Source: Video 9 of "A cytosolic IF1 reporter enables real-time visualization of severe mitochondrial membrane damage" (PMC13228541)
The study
The authors wound the epidermis of living, levamisole-immobilised adult C. elegans with a UV laser, film how mitochondria respond, and study MAI-1, a worm homologue of the ATP synthase inhibitor IF1 that lacks a mitochondrial targeting sequence.

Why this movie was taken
It belongs to the part on what happens to mitochondria after injury, and follows a precise laser wound aimed at a single mitochondrion. Green is MAI-1::GFP, expressed in the epidermis (col-19 promoter); magenta is NUC-1::mCherry, a lysosome lumen marker. No separate mitochondrial marker is included. There is one merged panel, a spinning-disk confocal view (single planes, according to the methods). The printed clock, apparently min:s, runs from -00:04 to 29:56, with negative time before wounding; this suggests about 4 s between distinct frames, although the caption says 2 frames per second. Scale bar 5 µm. The white arrowhead was added by the authors to point out an event.

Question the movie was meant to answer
After the wound, does the distribution of MAI-1 change, and how do MAI-1 and lysosomes behave relative to each other over time?

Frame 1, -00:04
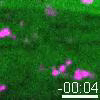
The adult worm's epidermis is a thin layer, mostly one large syncytium (hyp7), that lies beneath the cuticle and shares a continuous cytoplasm packed with mitochondria and lysosomes. In mitochondria, ATP synthase normally uses the proton gradient to make ATP. When that gradient collapses the enzyme can run backwards and burn ATP, and IF1-family proteins block this by binding its F1 part. MAI-1 resembles IF1 but lacks a targeting sequence, so in a healthy cell it should stay in the cytosol, separated from the matrix-facing F1 by the mitochondrial membranes. A laser hit on one mitochondrion tests whether damage changes that, and whether lysosomes, the cell's degradative compartments, then engage the injured organelle.

Seconds before wounding, MAI-1::GFP is spread through the cytoplasm with no distinct ring or spot that would suggest enrichment on an organelle. Its stronger signal along one edge probably reflects thicker cytoplasm there. NUC-1, a lysosomal DNase, marks separate lysosomes, some about a micron across and others clustered into bodies of roughly 2 µm; fainter ones are probably partly out of focus or carry less NUC-1. Mitochondria are unlabelled, so the target cannot be identified yet. This is the baseline: cytosolic MAI-1 and lysosomes without visible MAI-1 accumulation.

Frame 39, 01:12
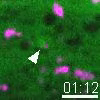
About a minute after the wound, MAI-1 begins to concentrate at one site. Between 00:44 and 01:00 a faint patch roughly 1 µm wide rises above the cytosolic MAI-1 at the arrowhead, and it persists at 01:12. The injured mitochondrion has probably become permeable, letting cytosolic MAI-1 reach and bind exposed F1. The delay would fit progressive loss of membrane integrity, but without a mitochondrial marker the patch could still be a local pool of cytoplasm.

By 01:12 a small NUC-1-positive lysosome lies beside the patch without overlapping it, so this is proximity, not yet engulfment. The larger lysosomes stay away; two in one cluster now form a single elongated body, by contact or fusion.

Neighbouring mitochondria probably react much sooner. MAI-1-poor pockets about 1 µm across, absent at -00:04, appear around the site by 00:04, reach their full extent by about 00:12 and then persist. In companion movies of the same study, such pockets are ringed by the outer-membrane marker TOMM-20, or prove to be depolarised mitochondria that swell while still excluding MAI-1. The same identity here would mean that swelling or depolarisation alone does not admit MAI-1. They are unlabelled in this movie, so a small focal shift at the wound may have helped expose them.

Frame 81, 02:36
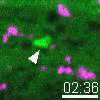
MAI-1 is now being captured and held by one bounded structure, very probably the injured mitochondrion. By about 01:24-01:40 the faint patch already spans most of its final extent, and over the next minute it mainly brightens and sharpens into a body about 2.5 by 1.5 µm. This filling of a fixed footprint argues against the earlier alternative of a loose cytoplasmic pool. Diffusion through leaky membranes could only bring MAI-1 level with the cytosol, so the clear excess implies binding, plausibly to F1 on the exposed inner membrane. No hollow rim is resolved, but surface coating cannot be excluded at this resolution. Neighbouring cytoplasm shows no similar accumulation, so the response is local.

The small NUC-1 lysosome stays at one end of the body, abutting without clear overlap, while larger lysosomes remain apart. There is no sign yet of MAI-1 entering a lysosome. The elongated lysosome noted at 01:12 now shows two lobes, favouring contact over completed fusion.

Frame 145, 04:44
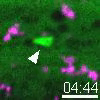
MAI-1 stays trapped on the injured mitochondrion, and capture now looks close to complete. The body keeps its roughly 2.5 µm length while its patchy interior fills into a more even, sharp-edged wedge. Retention for minutes beside a dimmer, mobile cytosolic pool supports stable binding, probably to F1, although the display is already saturated in its core and could hide further loading or internal structure. No other site accumulates MAI-1, and the MAI-1-poor pockets nearby stay empty, so the membrane damage that admits MAI-1 has not visibly spread even if neighbouring mitochondria are affected.

Lysosomes are moving around the mitochondrion without taking it up. The small NUC-1 lysosome abutting one end leaves between 03:16 and 03:40, so that contact was transient rather than a committed docking step. Another faint one reaches the body's flank by about 03:00 and remains beside it, without clear NUC-1 overlap.

Farther away, the lysosomal cluster remodels: one larger body separates into two lobes, faint NUC-1 bridges appear, and a small lysosome joins its two-lobed neighbour by 04:44. This could be tubulation, contact or fusion, and may be ordinary lysosome dynamics unrelated to the wound.

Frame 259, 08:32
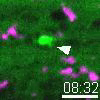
The injured mitochondrion is now changing shape while holding its MAI-1. Mostly between 06:36 and 07:56 the wedge draws in its tapered end and becomes a blunter, rounder body, shortening only from about 2.6 to 2.4 µm. Its projected area stays close to 2.5 µm² and its width hardly changes, so the membrane is being redistributed rather than compacted or swollen. Damaged mitochondria often round up as they lose membrane potential, inner-membrane organisation or cytoskeletal tethers; early wrapping by an autophagic membrane could also reshape it, but none is labelled. Tilting within this single plane could contribute. MAI-1 stays intense with no sign of spilling out, which supports binding.

Lysosomes still have not taken it up. The faint one on its flank fades from view by 06:36, and a small NUC-1 body appears off the opposite end from the retracting tip by 07:16, perhaps the same lysosome. It remains there, separate, near a short, faint MAI-1 projection that may be residual mitochondrial membrane. The distant cluster keeps separating and rejoining, so its bridge at 04:44 was not stable.

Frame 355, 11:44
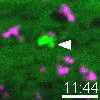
A lysosome has now docked against the injured mitochondrion. The small NUC-1 body that sat about a micron off its end closes the gap mostly between 09:04 and 09:36, then stays against the mitochondrion's shoulder and looks brighter by 11:44, through either more NUC-1 or better focus. This contact has lasted about two minutes, similar to the first one that broke, so it may be tethering or the start of degradation, but it is not proof of commitment.

The mitochondrion also bends. Its rounded outline develops a notch and a downturned lobe, most clearly at 11:44, so the earlier rounding was not a final state. Membrane remodelling, pulling or tilt through the plane could explain this; separation into two pieces is not visible.

MAI-1 stays bright and largely distinct from NUC-1. GFP usually dims in acidic lysosomes, so most of this MAI-1 is probably still outside an acidic lumen. Distant lysosomes keep remodelling, and one faint NUC-1 connection disappears without any shift of the cluster toward the wound.

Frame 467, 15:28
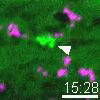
The injured mitochondrion is losing its compact form while still retaining MAI-1. Between about 12:20 and 13:36 it re-extends, and from 14:12 it becomes more lobed, reaching roughly 2.6 µm with deep notches by 15:28. The earlier rounding was therefore reversible. Loss of internal membrane support, pulling at contacts or early fragmentation could produce these lobes, but they remain joined. MAI-1 stays bright without a spreading halo, so it probably remains bound as the membranes deform.

The docked lysosome has neither engulfed the mitochondrion nor clearly left it. Its NUC-1 signal stretches into a short rod directed away from the mitochondrion, while a faint, pale overlap appears along the mitochondrion's upper edge. This could be a remaining contact or first uptake, but blur between planes could also produce it. At the opposite end, a larger lysosome extends a thin NUC-1 tail that narrows the gap to about 1 µm without touching.

Distant lysosomes also branch and shed small NUC-1 bodies, so tubulation is not specific to the wound.

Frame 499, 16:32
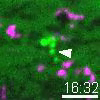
The injured mitochondrion now appears to be shedding MAI-1-loaded pieces. A small bud moves outward at one end by 16:00-16:12, then lies back against the main body by 16:20, so that one did not clearly escape. Within the next 12 s, two MAI-1 puncta, each roughly 0.6 µm across, appear in a row beyond the opposite lobe, the farther one dimmer. Such a fast, aligned release suggests a pulled membrane tubule that beads or breaks, perhaps through motors or fission machinery, though thin connections or arrival from another plane remain possible. MAI-1 travelling in discrete spots rather than a haze fits binding to membrane fragments.

The pieces point toward a nearby lysosome pair but have not reached it and carry no clear NUC-1. The docked lysosome rounds up against the mitochondrion around 15:40-15:48, then stretches and dims, leaving a pale overlap at its shoulder. That strengthens the case for contact, not for uptake. The larger lysosome's tail draws back, so its approach was transient.

Elsewhere, a long lysosome curls over one of the MAI-1-poor pockets by 16:12. If that pocket is a swollen mitochondrion, lysosomes can embrace a neighbour that has captured no MAI-1, though the pocket could be another organelle.

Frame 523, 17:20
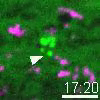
The injured mitochondrion has now apparently released MAI-1-loaded fragments, and a lysosome makes contact with one. At 16:40 the nearer piece still touches the lobe, so the separation at 16:32 was not final. By 16:48 both pieces lie across a gap of about 1 µm, although a thin tether or a connection outside this plane cannot be excluded. Within the next 4 s the pair swings round, so the brighter piece, until then nearer the mitochondrion, now leads. The parent body keeps its bright MAI-1, so only a small portion has left.

The brighter fragment reaches the lysosome by 16:56. The lysosome extends a NUC-1 lobe toward it at 17:04, and they abut at 17:12, while the fainter fragment trails. At 17:20 the bright fragment has sprung back about 1.4 µm, closer to the mitochondrion, and the fainter one shifts about 1 µm the same way, while a thin NUC-1 tail points at the bright one. Moving together, the two are probably linked to each other; a tether to the parent stretched by motors, or recoil after release, could also contribute. MAI-1 and NUC-1 remain mostly separate, so this supports docking, not delivery into the lumen.

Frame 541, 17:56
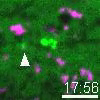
The MAI-1-loaded fragments break contact with the lysosome and travel away past the parent mitochondrion, so docking did not lead to visible uptake. By 17:24 the brighter fragment is back against the lysosome and stays there until about 17:32. Both fragments then reverse and cover nearly 5 µm by 17:56, fastest around 17:40-17:44 at roughly 0.4 µm/s. They keep their order and similar spacing, suggesting a physical link or shared cargo. The speed fits microtubule motors, though cytoplasmic flow could contribute. Because they pass the parent, recoil on a tether to it, suggested at 17:20, now looks less likely.

The fragments dim to a diffuse spot while the parent stays bright, so general bleaching is unlikely; focal drift or MAI-1 loss is possible. No NUC-1 accompanies them, giving no support for quenching inside a lysosome. A small NUC-1 body remains near the broken contact, perhaps shed from the lysosome's tail.

The parent's lobes narrow at their junctions but stay joined, and the lysosome at its shoulder separates by nearly 1 µm.

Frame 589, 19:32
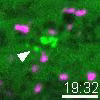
The MAI-1-loaded fragments turn back toward the injured mitochondrion, and a lysosome closes in on them again. They wander rather than run steadily: the signal drifts toward the parent by 18:28, shifts back and nearly fades by 19:00, then reappears as a bright punctum about 1 µm from the parent by 19:16, with a fainter spot trailing. If these are the same pieces, their dimming at 17:56 was mostly movement out of this plane, because MAI-1 that had leaked away or been destroyed would not recover so quickly. Reversals like these fit motors pulling in opposite directions. The pair is still about 1.3 µm apart, much as during the outward run, so a thin membrane link may still join them.

The nearby lysosome, after stretching and showing two lobes, moves over 1 µm toward the brighter fragment after 19:00. A faint NUC-1 spot touches that fragment at 19:16, and by 19:32 the lysosome points a short tail toward it. NUC-1 and MAI-1 still do not clearly merge, so this is renewed approach, not uptake. The parent stays bright and lobed.

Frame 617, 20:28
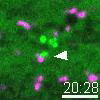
The injured mitochondrion now appears to divide while a lysosome holds on to its MAI-1-loaded fragment. The junction between the parent's lobes thins, and by 20:00 one lobe has become a separate sphere about 0.9 µm across; by 20:28 a narrow, MAI-1-poor gap lies between it and the remaining two-lobed piece. Fission machinery or passive beading of weakened membrane could do this, and a tether below resolution may remain. Both parts stay bright, so MAI-1 is partitioned with the membranes, as expected if it is bound.

The brighter fragment shifts back briefly at 19:40, meets the lysosome's tip by 19:48, then stays against it for about 40 s while sliding around its surface. The fainter fragment catches up and is no longer separate by 20:20, when the docked body is longer and brighter, suggesting joining or stacking. At 20:28 a faint NUC-1 lobe flanks the fragment, with a pale interface. This favours firmer tethering, perhaps early wrapping, but the MAI-1 signal remains bright and mostly outside NUC-1, so delivery into the lumen is not shown.

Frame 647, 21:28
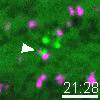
A lysosome keeps its hold on the MAI-1-loaded fragment, which shrinks while pinned between NUC-1 signals. This contact, begun at 19:48, has now outlasted the fragment's earlier brief dockings, favouring stable tethering. The lysosome slides beneath the fragment, and the faint NUC-1 lobe persists on the opposite flank. At 21:00 the fragment stretches between the two; by 21:16-21:28 it has contracted to about 0.6 µm, with a pale border against NUC-1. Partial wrapping or early uptake, with GFP quenched in an acidic lumen, could explain the loss, but so could compaction or movement out of plane. The remaining MAI-1 still lies mostly outside NUC-1, so the fragment has not clearly entered the lumen.

The parent's separated sphere stays distinct, supporting true division. In the other piece, the inner lobe fades or folds back from about 20:48, leaving mainly one rounded body by 21:28. No new fragment is seen leaving, so merging or tilt is likelier than another division. The lysosome near its shoulder brightens but remains apart, with only a faint, pale signal between them.

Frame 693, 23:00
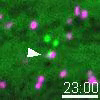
The lysosome keeps hold of the MAI-1-loaded fragment, but the fragment does not yet show lasting loss of MAI-1. Contact has now lasted over three minutes. The lysosome pivots around the fragment between 21:44 and 22:28, and the pair shifts together by almost 1 µm, so they are probably physically tethered. MAI-1 dims around 22:28-22:36 as the faint NUC-1 lobe on the opposite flank gives way to a pale mixed signal, then returns to nearly its earlier brightness by 22:44. Fluorescence lost to acid or digestion would not come back so fast, so that dimming was mostly turning or movement out of this plane.

At 23:00 MAI-1 forms a small cap with a pale border against the lysosome. Close wrapping could produce this border, as could blur between two touching bodies, and uptake is not shown. Both parent pieces stay bright throughout, so the dip was local rather than bleaching.

The parent pieces remain separate spheres. The lysosome near the parent dims and drifts off by 23:00, so proximity alone does not commit a lysosome to this mitochondrion.

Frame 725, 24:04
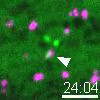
The lysosome and the MAI-1-loaded fragment now overlap more closely, which may be early uptake or fusion with a compartment that encloses the fragment. The distinct MAI-1 cap is still bright at 23:08, but by 23:24 it has become a pale wedge where MAI-1 and NUC-1 signals mix, and this mixing lasts over the next 40 s. MAI-1, previously at about the cytosolic level over the lysosome's centre, now exceeds it there by roughly a third. By 24:04 the pair forms one elongated body, pale at one end and richer in NUC-1 at the other, with less intense NUC-1. Lysosomal contents spreading into the fragment's compartment would fit. However, the fragment's peak MAI-1 falls by only about a tenth, so clear acid quenching or digestion of GFP is not visible. Overlap in depth or a focal shift could still mimic mixing.

The nearer parent sphere stays bright. The other sphere dims and stretches only near the end, with no NUC-1 beside it, so a change in focus or shape is likelier than lysosomal uptake. A distant two-lobed lysosome draws into one oval, by fusion or tilt.

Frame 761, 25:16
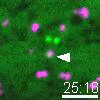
The lysosome and the MAI-1-loaded fragment now look like a single compartment, which strengthens the case for uptake. Through 24:40 a dim MAI-1 wedge still protrudes from the NUC-1-rich end, and at 24:28 the two signals even lie side by side, so mixing was less complete than it looked at 24:04. The wedge then shortens, and by 25:16 the pair is one rounded body about 1 µm across, pale throughout. Fusion followed by rounding and content mixing would produce this, though the fragment could instead lie above or below the lysosome. MAI-1::GFP that stays visible suggests incomplete acidification or digestion.

Both parent spheres stay bright and free of NUC-1. The farther one regains its round shape, supporting a change in focus or shape rather than loss at 24:04; the pair draws closer but keeps a gap.

The distant oval repeatedly becomes two-lobed again, so its earlier merging was not stable fusion.

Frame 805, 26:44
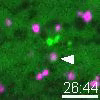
The injured mitochondrion now appears to shed a second MAI-1-loaded piece, while the lysosome keeps the first. By 25:32 the two parent spheres meet end to end as one short rod, so their earlier division may have left a tether, or they have simply touched or re-fused. The rod stretches into a beaded tail by 26:12, and its outer bead lies across a gap by 26:28. By 26:44 a dimmer MAI-1 punctum sits nearly 2 µm from the parent, probably the same bead partly out of plane. This stretch, bead and separate sequence resembles the 16:32 release, favouring pulling on membrane with fission or passive beading. The new piece carries no NUC-1.

The lysosome and first fragment stay together, but a paler, MAI-1-richer side recurs through 26:28, so mixing at 25:16 was less uniform than it looked. Between 26:28 and 26:44 MAI-1 drops to about one and a half times the cytosolic level. NUC-1 weakens at the same time, so movement of the whole pair out of this plane explains the drop more simply than acid quenching or digestion, which should dim GFP while sparing NUC-1::mCherry.

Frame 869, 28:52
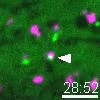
The injured mitochondrion is breaking up further, and its MAI-1-loaded pieces are being carried through the epidermis. The bright parent sphere draws away from the rod by 27:04 and abuts the lysosome holding the first fragment by 27:08. It dims by 27:24, then lies about a micron to the side by 27:28 and about 2 µm away by 27:48, so this first lysosomal contact lasted under half a minute. It meets a faint NUC-1 body by 28:28. A short rod remains near the original site.

The bead shed at 26:28 is the fastest piece. It returns to within a micron of the rod by 27:08-27:12, then runs nearly 5 µm in 8 s, about 0.6 µm/s, and leaves the field. A matching punctum re-enters at the same edge by 27:40, drifts slowly, then from 28:16 to 28:28 crosses about 9 µm, speeding up to about 1 µm/s, and leaves again. By 28:52 a similar punctum lies beside a distant lysosome. This pause-and-run travel fits microtubule motors, although its identity across the gaps is inferred.

The first fragment stays with its lysosome, yet MAI-1 re-brightens as a cap and even protrudes beyond NUC-1 at 28:12-28:28, at the brightness it had when it docked around 20:00. The weak MAI-1 at 26:44 was therefore focus or orientation, not steady digestion. The pale overlap still favours close association or partial uptake, without visible net quenching.

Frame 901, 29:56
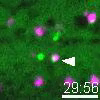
A second MAI-1-loaded fragment now joins a lysosome. The small punctum next to the distant lysosome slides along its edge by 29:16. By 29:24 it is no longer separate, leaving a pale mixed cap on the NUC-1 body that lasts to the end. This repeats the first fragment's pattern, but faster, and fits docking followed by fusion or partial uptake, although overlap in depth remains possible.

The first fragment and its lysosome turn about a quarter circle together, so the two are firmly coupled. Their pale interface persists, and the MAI-1 signal is as strong relative to the cytosol as when the fragment docked near 20:00. No net quenching or digestion is therefore visible after ten minutes of contact.

The large piece rounds up and moves about 2 µm toward that pair, mostly before 29:24, then stalls without touching. A faint NUC-1 body trails it, probably tethered or sharing transport.

Half an hour after wounding, MAI-1 remains concentrated on discrete pieces, consistent with stable binding. Lysosomes have engaged some pieces, while the rod near the original site stays bright and shows no clear uptake.

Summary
MAI-1 resembles the ATP synthase inhibitor IF1 but stays in the epidermal cytosol, kept from matrix-facing F1 by intact mitochondrial membranes. At -00:04 it was diffuse and lysosomes showed no MAI-1 accumulation. Within seconds of the wound, MAI-1-poor pockets appeared nearby, probably swelling mitochondria that still excluded it. From about 00:44 MAI-1 concentrated at one site, filling a body of roughly 2.5 µm by 02:36-04:44, very probably the injured mitochondrion. An excess held above the cytosolic level implies binding, plausibly to exposed F1. That body rounded by 08:32, bent, then became lobed by 15:28. One lysosome stayed docked at its shoulder from about 09:30 to 17:15 without taking it up. From about 16:30 the body shed MAI-1-loaded pieces, which moved in both directions, and by 20:28 it had apparently divided. A lysosome held one fragment from 19:48, and MAI-1 and NUC-1 signals partly mixed from 23:24, but a bright MAI-1-rich side persisted to 29:56. Breakup continued, and a small punctum joined a distant lysosome by 29:24. Lysosomes therefore engage the damage piece by piece, with no visible net loss of MAI-1 from the first fragment and bright pieces still free.

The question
Yes for redistribution: MAI-1 changes from diffuse (-00:04) to concentrated on one structure (00:44-04:44) and stays on it and its fragments to 29:56. The movie shows this clearly, although without a mitochondrial marker the structure's identity is inferred from the targeted wound. A companion movie with TOMM-20 shows MAI-1 gathering on mitochondria after wounding.

The lysosome relation is only partly answered. MAI-1 and NUC-1 stay largely separate at first, with contacts that end (first lysosome until 03:16-03:40, shoulder lysosome until about 17:15, fragment at 16:56-17:32). Sustained docking of a fragment follows from 19:48, then partial overlap (23:24-25:16, 29:56). This supports association and possible uptake of fragments. Single planes cannot exclude stacking in depth. The fragment's MAI-1 dipped around 22:30 and 26:44 but returned to its starting brightness by 28:12, which argues against completed digestion.

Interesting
First, a lysosome spent nearly eight minutes against the large parent without uptake, whereas overlap with NUC-1 developed only on small pieces. Fragmentation may make pieces small enough to enclose. Confidence is low to moderate: it rests on one event plus a weaker second one, and in a companion movie a lysosomal membrane (SCAV-3) encloses one lobe of a body that is still two-lobed. Wound-induced mitochondrial fragmentation in this tissue does not need DRP-1 but needs MIRO-1 (PMC7044169), so blocking division would mean testing miro-1 as well as drp-1. LGG-1, which gathers on MAI-1-marked bodies in another companion movie, could be imaged together with NUC-1 to order autophagic wrapping and lysosomal contact.

Second, pieces travel in bursts. Two fragments moved nearly 5 µm in order (17:32-17:56), reaching about 0.4 µm/s, then reversed, and a later bead ran at 0.6 to 1 µm/s (27:12-27:20 and, if it is the same bead, 28:16-28:28) before a similar punctum met a distant lysosome. Opposing microtubule motors, which move mitochondria in other cells (PMC8319186), could do this and raise the chance of meeting lysosomes. Confidence in the movement is fairly high, in motors low. Fast volumetric imaging with a microtubule marker and kinesin or dynein depletion would test it.

Third, MAI-1 remained as bright as at docking beside or within a NUC-1-positive compartment for over six minutes, although superfolder GFP fused to NUC-1 is quenched over time in worm lysosomes (PMC10085801). The fragment may sit outside the lumen, wrapped but not fused, or acidification may be delayed. I cannot choose between them. Correlative electron microscopy would locate the fragment, and a pH-sensitive tag on MAI-1 would report acidification.

